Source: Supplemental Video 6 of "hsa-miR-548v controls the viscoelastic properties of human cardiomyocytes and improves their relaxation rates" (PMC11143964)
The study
The authors screen human microRNA mimics in cardiomyocytes derived from human induced pluripotent stem cells (hiPSC), then test one, hsa-miR-548v, in single cells and in engineered 3D cardiac tissues, asking what it does to contraction and relaxation.

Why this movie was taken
The text cites Videos 3-6 together as high-speed recordings of engineered tissues about 2 weeks after they were made, just before microRNA transfection. This one shows a ring-shaped tissue (about 400 µm) made from hiPSC-cardiomyocytes and human fibroblasts mixed 3:1 in a mold. Single bright-field view, 10x objective, no fluorescent marker. Recordings are described as 10 s long; the file's playback speed relative to real time is not given, and there is no clock or scale bar. Unsure: which of three healthy-donor hiPSC lines (Control-1, -2 or -3) was used; no label says so, and the untreated state is inferred from the text.

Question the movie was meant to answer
Does the ring tissue move, and if so, with what amplitude, speed and rhythm?

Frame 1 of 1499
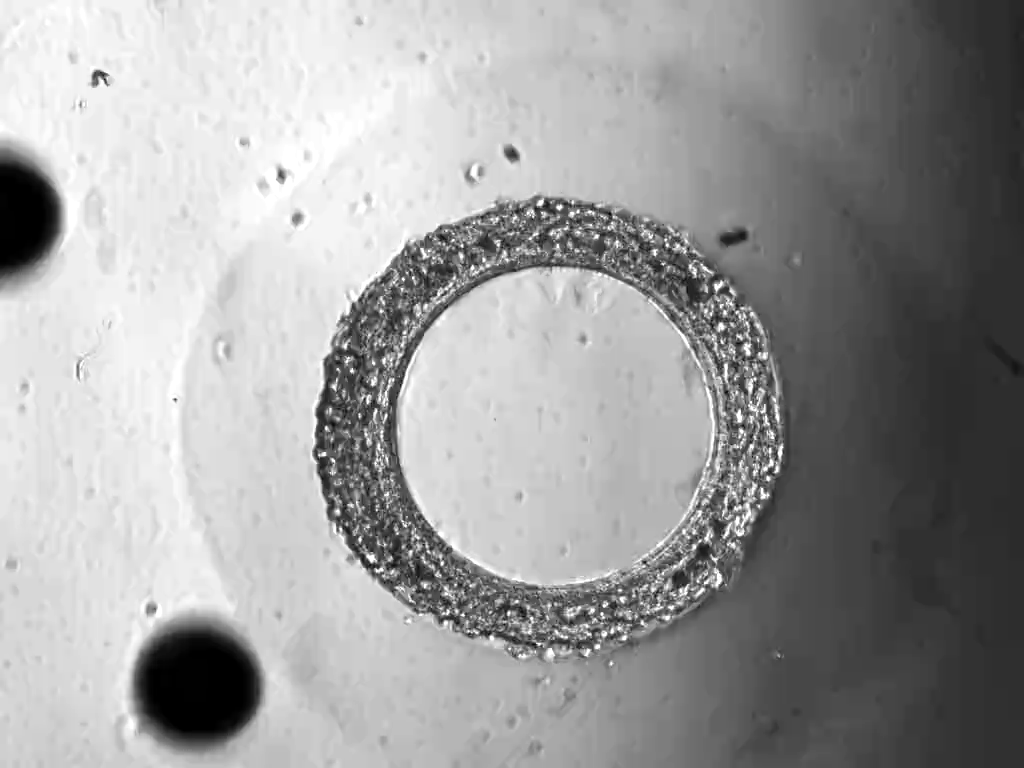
Cardiomyocytes and fibroblasts have compacted into a continuous ring of tissue, a miniature band of heart muscle that can shorten around its own circumference. About three in four of the cells seeded were hiPSC-cardiomyocytes. In such cells generally, an action potential admits calcium, the sarcoplasmic reticulum releases more, and myosin pulls on actin until calcium is pumped away and the sarcomeres relax. Gap junctions normally spread the excitation from cell to cell, so the whole ring can beat together without an external pacemaker. The fibroblasts typically lay down and tighten matrix, which carries force between myocytes.

Here the wall is dense and unbroken. Its inner margin is smooth and almost circular, with fine streaks running along it, which suggests cells and matrix aligned by circumferential tension, probably against a central post of the mold. The outer margin, which has no such support, is bumpier, with rounded cells at the surface.

The recording asks whether this tissue, presumably not yet treated with microRNA, beats, and how far, how fast and how regularly. One frame cannot tell whether the ring is relaxed or contracted, and bright-field contrast does not distinguish myocytes from fibroblasts, so this frame serves as the reference position for later displacement.

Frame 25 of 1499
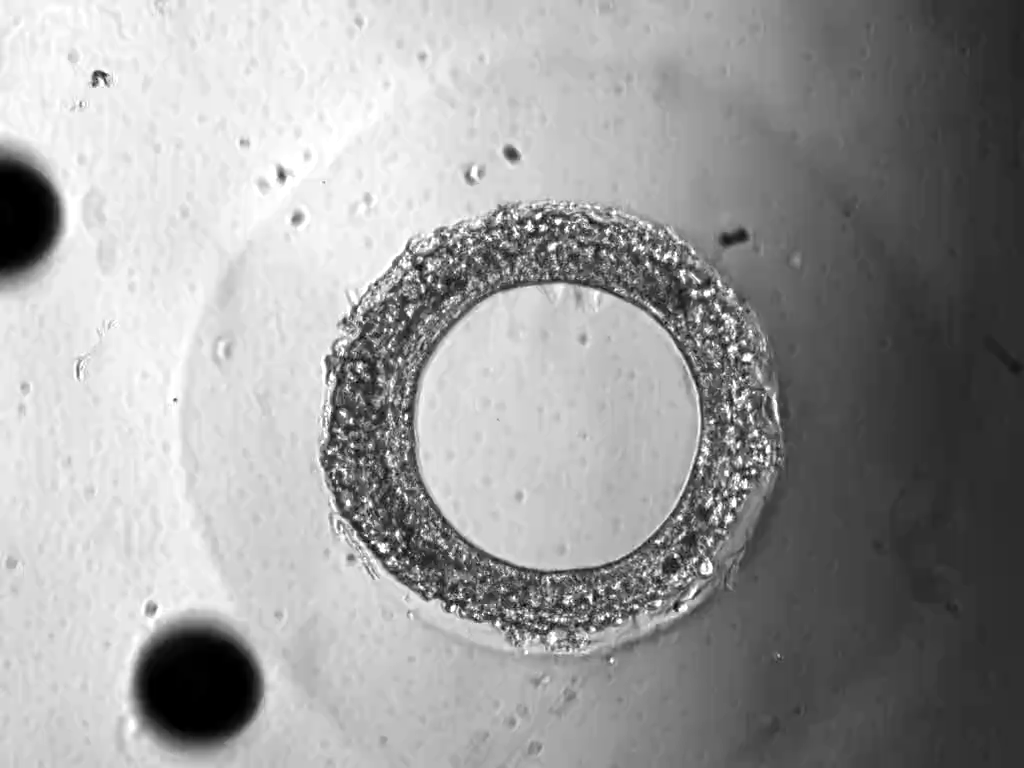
The cardiomyocytes contract together, and the ring shortens around its circumference. Its lumen narrows by about a tenth in diameter, or a fifth in area, while the surrounding specks stay put, so this is tissue motion rather than drift. The wall thickens as it shortens, as expected for muscle of nearly constant volume. Shortening starts just after frame 7, is mostly complete by frame 17 and peaks near frame 22, with relaxation barely begun at 25. If 1,499 frames span 10 s, this upstroke takes about 0.1 s, most of it within about 0.06 s.

All sectors move inward with no obvious lag, consistent with excitation spreading quickly through gap junctions and triggering calcium release and crossbridge cycling nearly everywhere at once. At the 10-20 cm/s reported for such cells (cited in PMC11001295), a wave would cross a ring this small within about one frame. The outer margin generally retracts a little less than the inner one. It leaves a pale rim along the lower side, perhaps matrix, a thin basal cell layer or a mold edge the tissue has pulled from.

Frame 1 was therefore close to relaxed. Any central post must yield as the muscle squeezes it; a similar ring assay uses a soft, transparent hydrogel pillar (PMC11001295).

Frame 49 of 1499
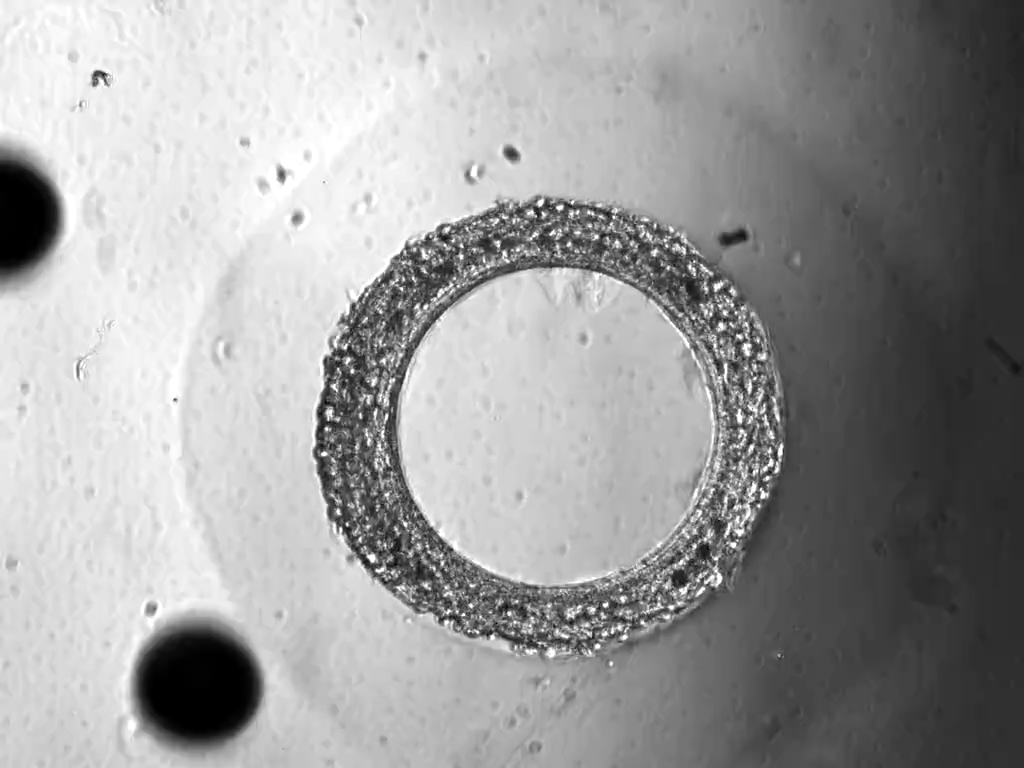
The cardiomyocytes relax together and the ring lengthens again, completing its first recorded twitch. The lumen stays near its minimum until about frame 28, widens fastest up to frame 41, then levels off by frames 45-49, about 11% wider in diameter and within about 0.3% of its frame 1 size. At the assumed 150 frames per second, most of this relaxation takes about 0.1 s, nearly twice as long as the main part of the upstroke. That asymmetry is usual in heart muscle, where activation is abrupt and calcium removal and crossbridge detachment are slower.

Cytosolic calcium is presumably falling as SERCA and sodium-calcium exchange clear it, letting crossbridges detach. Elastic recoil then restores length, from titin, matrix and probably a soft central pillar: the lumen stays round, as it would around a compressed elastic core. The wall thins, and streaks along its inner margin become clearer as cells and matrix are stretched circumferentially.

The outer wall moves back over most of the pale lower rim. That rim is probably a fixed edge or thin attached layer that the tissue pulls away from at each contraction; in a similar ring assay fibroblasts form a basal layer on the glass (PMC11001295). Rhythm needs a second beat.

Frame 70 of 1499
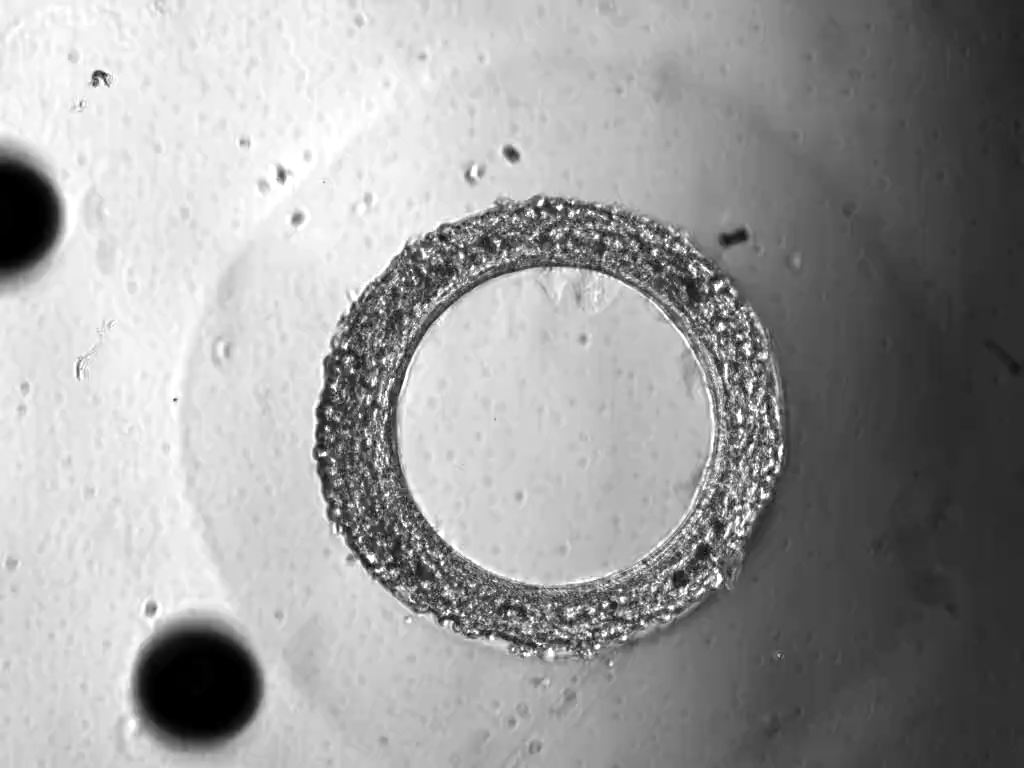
The ring comes to rest in diastole: its cardiomyocytes stay relaxed from frame 49 to frame 70, about 0.14 s at the assumed 150 frames per second. The lumen keeps nearly the same diameter, widening only by a last 0.3% or so, about 3% of the twitch, so relaxation was almost complete by frame 49 with a small slow tail. The pale rim below the outer wall also keeps narrowing slightly. Such late settling could come from the last crossbridges detaching or from viscous creep in matrix and support. A nearly steady length means that any remaining active tension is balanced by passive stretch in matrix and titin and by whatever supports the ring. It does not mean the tissue bears no load.

No sector twitches on its own and no aftercontraction appears, so nothing here suggests stray calcium release strong enough to move the wall. The cells need not be electrically quiet, though. hiPSC-cardiomyocytes commonly have little stabilising IK1 current, and their membranes often drift toward threshold between beats through the funny current and calcium cycling. Such a drift is probably under way, but bright field cannot show it.

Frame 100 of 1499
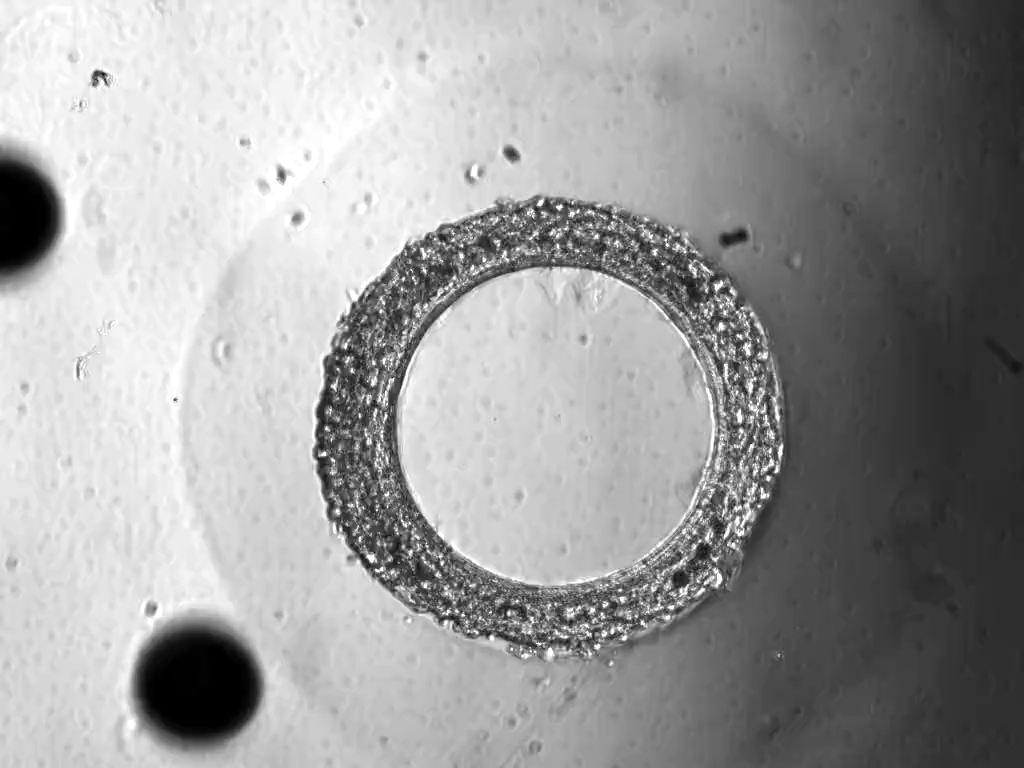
The ring is still in diastole, with its cardiomyocytes relaxed. Lumen, wall thickness and individual surface cells keep their positions through frame 100, and a whole twitch, which took about 40 frames, could not have passed unseen.

The pause now exceeds 50 frames, so the tissue has spent longer at rest than in its first twitch. With no second upstroke yet, the beat interval is at least about 0.6 s at the assumed 150 frames per second, a rate below roughly 100 beats per minute if the rhythm is regular. Such a pause would give SERCA time to refill the sarcoplasmic reticulum, and let sodium and calcium channels and ryanodine receptors recover, so the next beat could release a similar amount of calcium. The wall's stillness also argues against slow tension build-up or asynchronous beating large enough to move it. What sets the interval, probably pacemaker-like cells within the ring, remains a guess.

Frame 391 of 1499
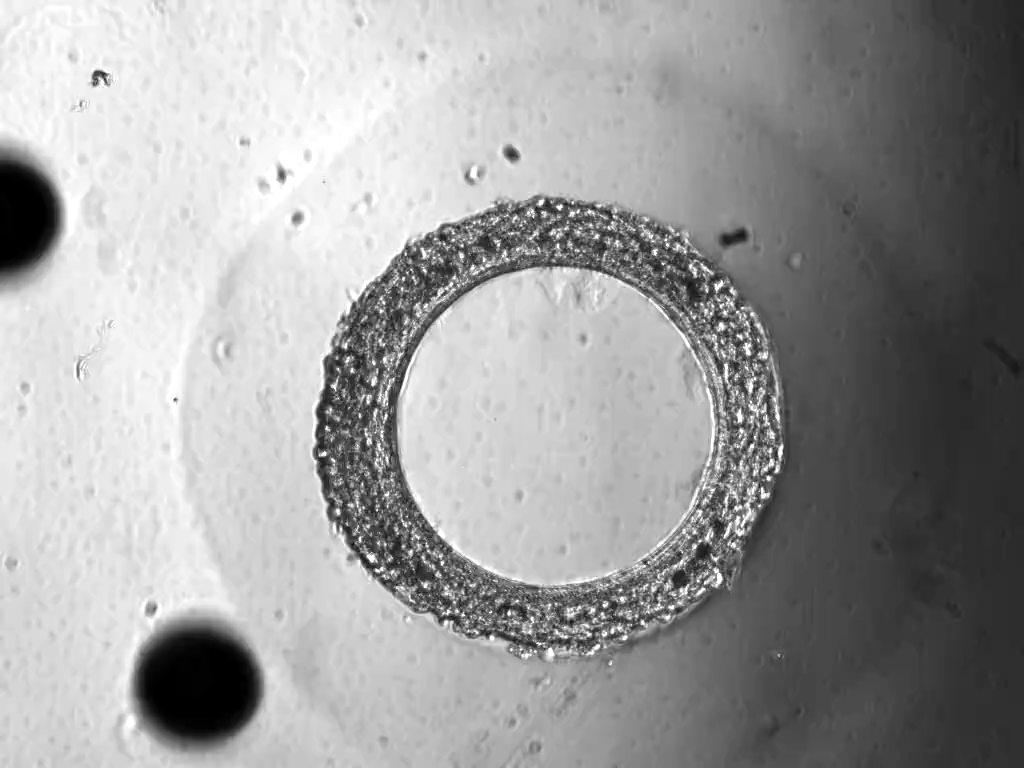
The cardiomyocytes beat three more times with nearly the same mechanics as at the start. These twitches are half-way through their upstrokes near frames 107, 204 and 304, and each narrows the lumen by just over a tenth. In the last, the ring is at rest at frame 292, about half shortened at 304, near peak at 317, half relaxed at 329, and almost back to full diameter by 341. It then stays in diastole through 391. Repeating both amplitude and twitch length (about 40 frames) suggests that calcium release and reuptake are similar from beat to beat. The unchanged resting lumen argues against contracture or lasting slippage.

Successive intervals are about 97, 97 and 98 frames, or roughly 92 beats per minute at the assumed 150 frames per second. With no dropped, extra or premature beat, one dominant pacemaker site probably drives the ring.

Flecks just inside the lumen stay still while the wall moves over them, so they are probably residue on a fixed surface rather than tissue carrying force.

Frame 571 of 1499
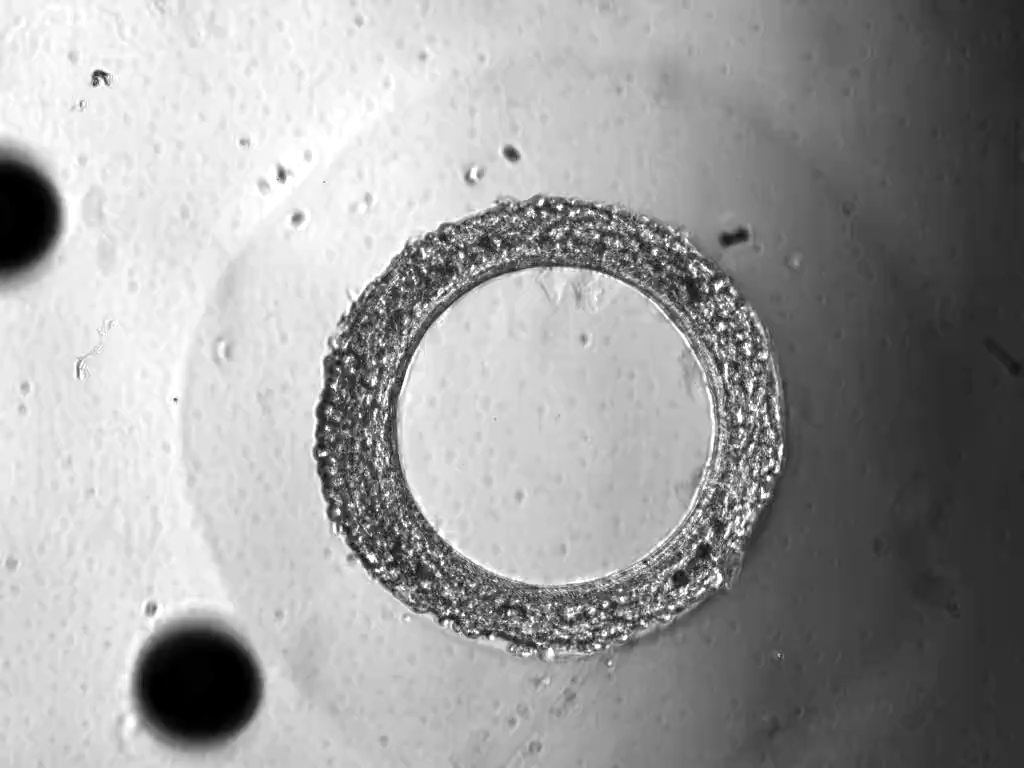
The cardiomyocytes keep a steady beat, with two more twitches, half-way up near frames 403 and 502, and the tissue's resting state is unchanged: at frame 571 it is back in diastole, with the same lumen and wall as at 391. In the latest twitch the ring is still at rest at frame 497. It is already about 9% narrower across the lumen at 509, passes a peak of just over a tenth near 514, is back at about 9% by 521 and has nearly re-lengthened by 534. At the assumed 150 frames per second, the bulk of shortening takes about 0.06 s and the bulk of relaxation about 0.1 s, as in the first twitch.

The two intervals are about 100 and 99 frames, or roughly 90 beats per minute, slightly longer than the 97 of the first beats. The small change is compatible with a single pacemaker site whose rate wanders a little.

At peak, the lumen becomes faintly faceted, so shortening is not perfectly uniform. Local differences in myocyte density or matrix stiffness may explain it.

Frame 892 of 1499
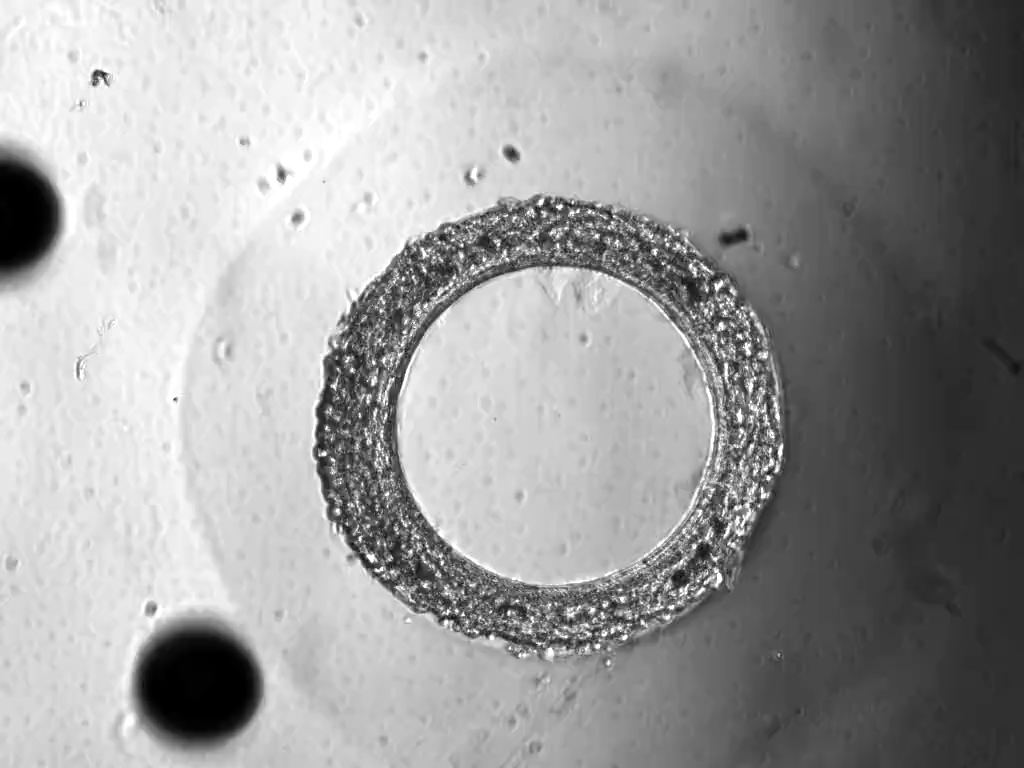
The cardiomyocytes are still beating from an unchanged resting state: at frame 892 the ring is in diastole, with the same lumen, wall and surface cells as at 571. Three twitches occur, half-way up near frames 601, 699 and 799, each narrowing the lumen by just over a tenth. In the third the ring rests at frame 793, has a lumen about 9% narrower at 805 and 818 on either side of the peak, recovers most of its diameter by 830 and almost all the remainder by 843. The peak is therefore brief, and relaxation is fast before a small slower tail, probably as the last crossbridges detach while calcium is cleared.

The intervals are about 98, 98 and 100 frames, still about 90 beats per minute at the assumed 150 frames per second, and no further upstroke appears by 892.

The faint faceting of the lumen returns at peak, which favours lasting local differences in wall stiffness or myocyte content over chance variation in one beat.

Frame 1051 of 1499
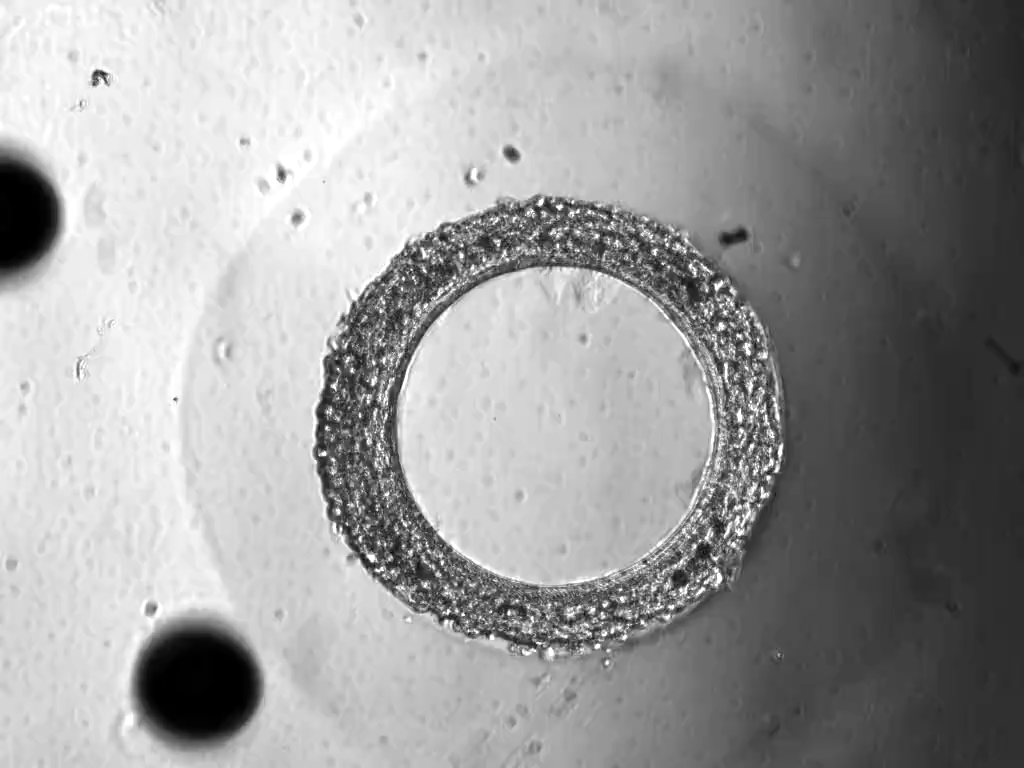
The cardiomyocytes keep nearly the same pace and the same strength through two more twitches, half-way up near frames 899 and 998, and the ring ends in diastole at frame 1051 with lumen and wall as at 892. Around the second twitch, it rests from 952 through 989. The lumen is about 7% narrower at 1001 and close to a tenth narrower at 1014, just past its peak, then regains roughly two-thirds of that loss by 1026 and nearly all the rest by 1039.

The two intervals are about 100 and 99 frames, about 90 beats per minute at the assumed 150 frames per second, with no skipped or extra beat, so the dominant pacemaker probably did not shift noticeably.

Streaks along the inner margin fade during shortening and return at rest, as expected if aligned cells and matrix are restretched on every cycle. Unchanged peak shortening suggests that calcium cycling refills its stores between beats, with no visible fatigue.

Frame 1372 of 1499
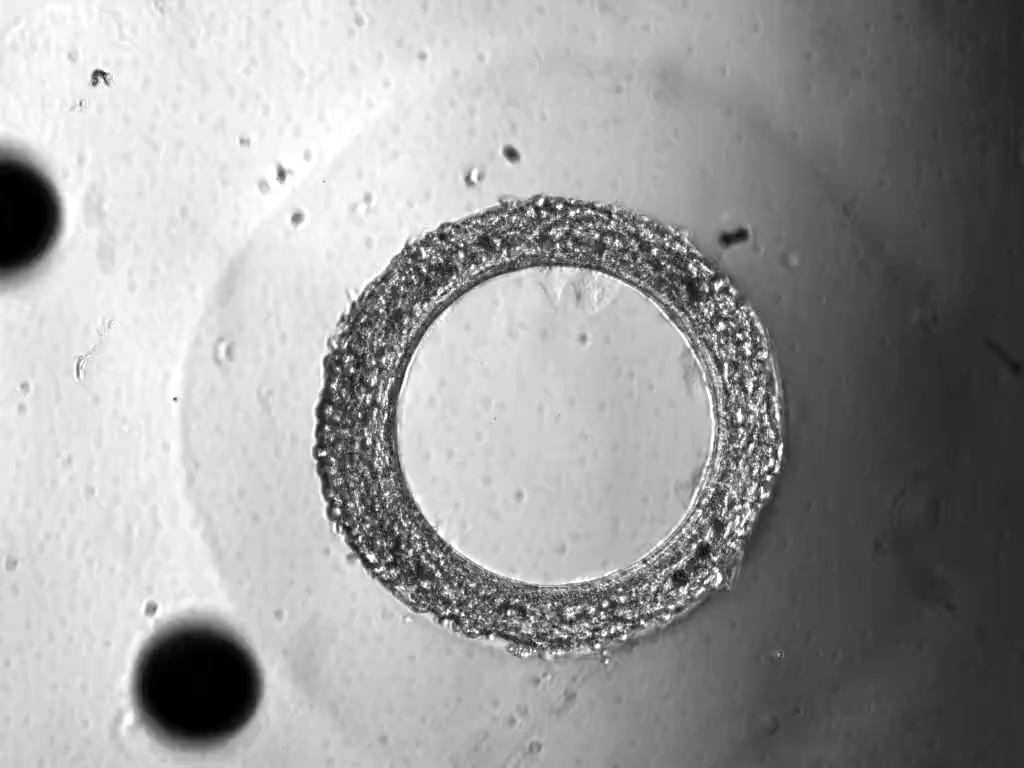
The cardiomyocytes still beat with the strength seen at the start, through three twitches half-way up near frames 1097, 1197 and 1298, and by frame 1372 the ring is in diastole with the same lumen, wall and surface cells as at 1051. In the third twitch it rests through frame 1285, has only begun to shorten at 1298, and is about a tenth narrower at 1310. It regains nearly half of that loss by 1323 and almost all by 1335. Unchanged resting length and shortening argue against fatigue, contracture or remodelling over this recording, and suggest that calcium release and removal stay balanced.

The intervals are about 98, 101 and 101 frames. The last two are the longest pair so far, against 97 for the first beats, so the pacemaker has slowed by roughly 4%, from about 93 to 89 beats per minute at the assumed 150 frames per second. The step is small but larger than the timing error. Its cause, perhaps slight cooling or ordinary wandering of pacemaker rate, is a guess.

The lumen is again faceted at peak, further supporting fixed regional differences in the wall.

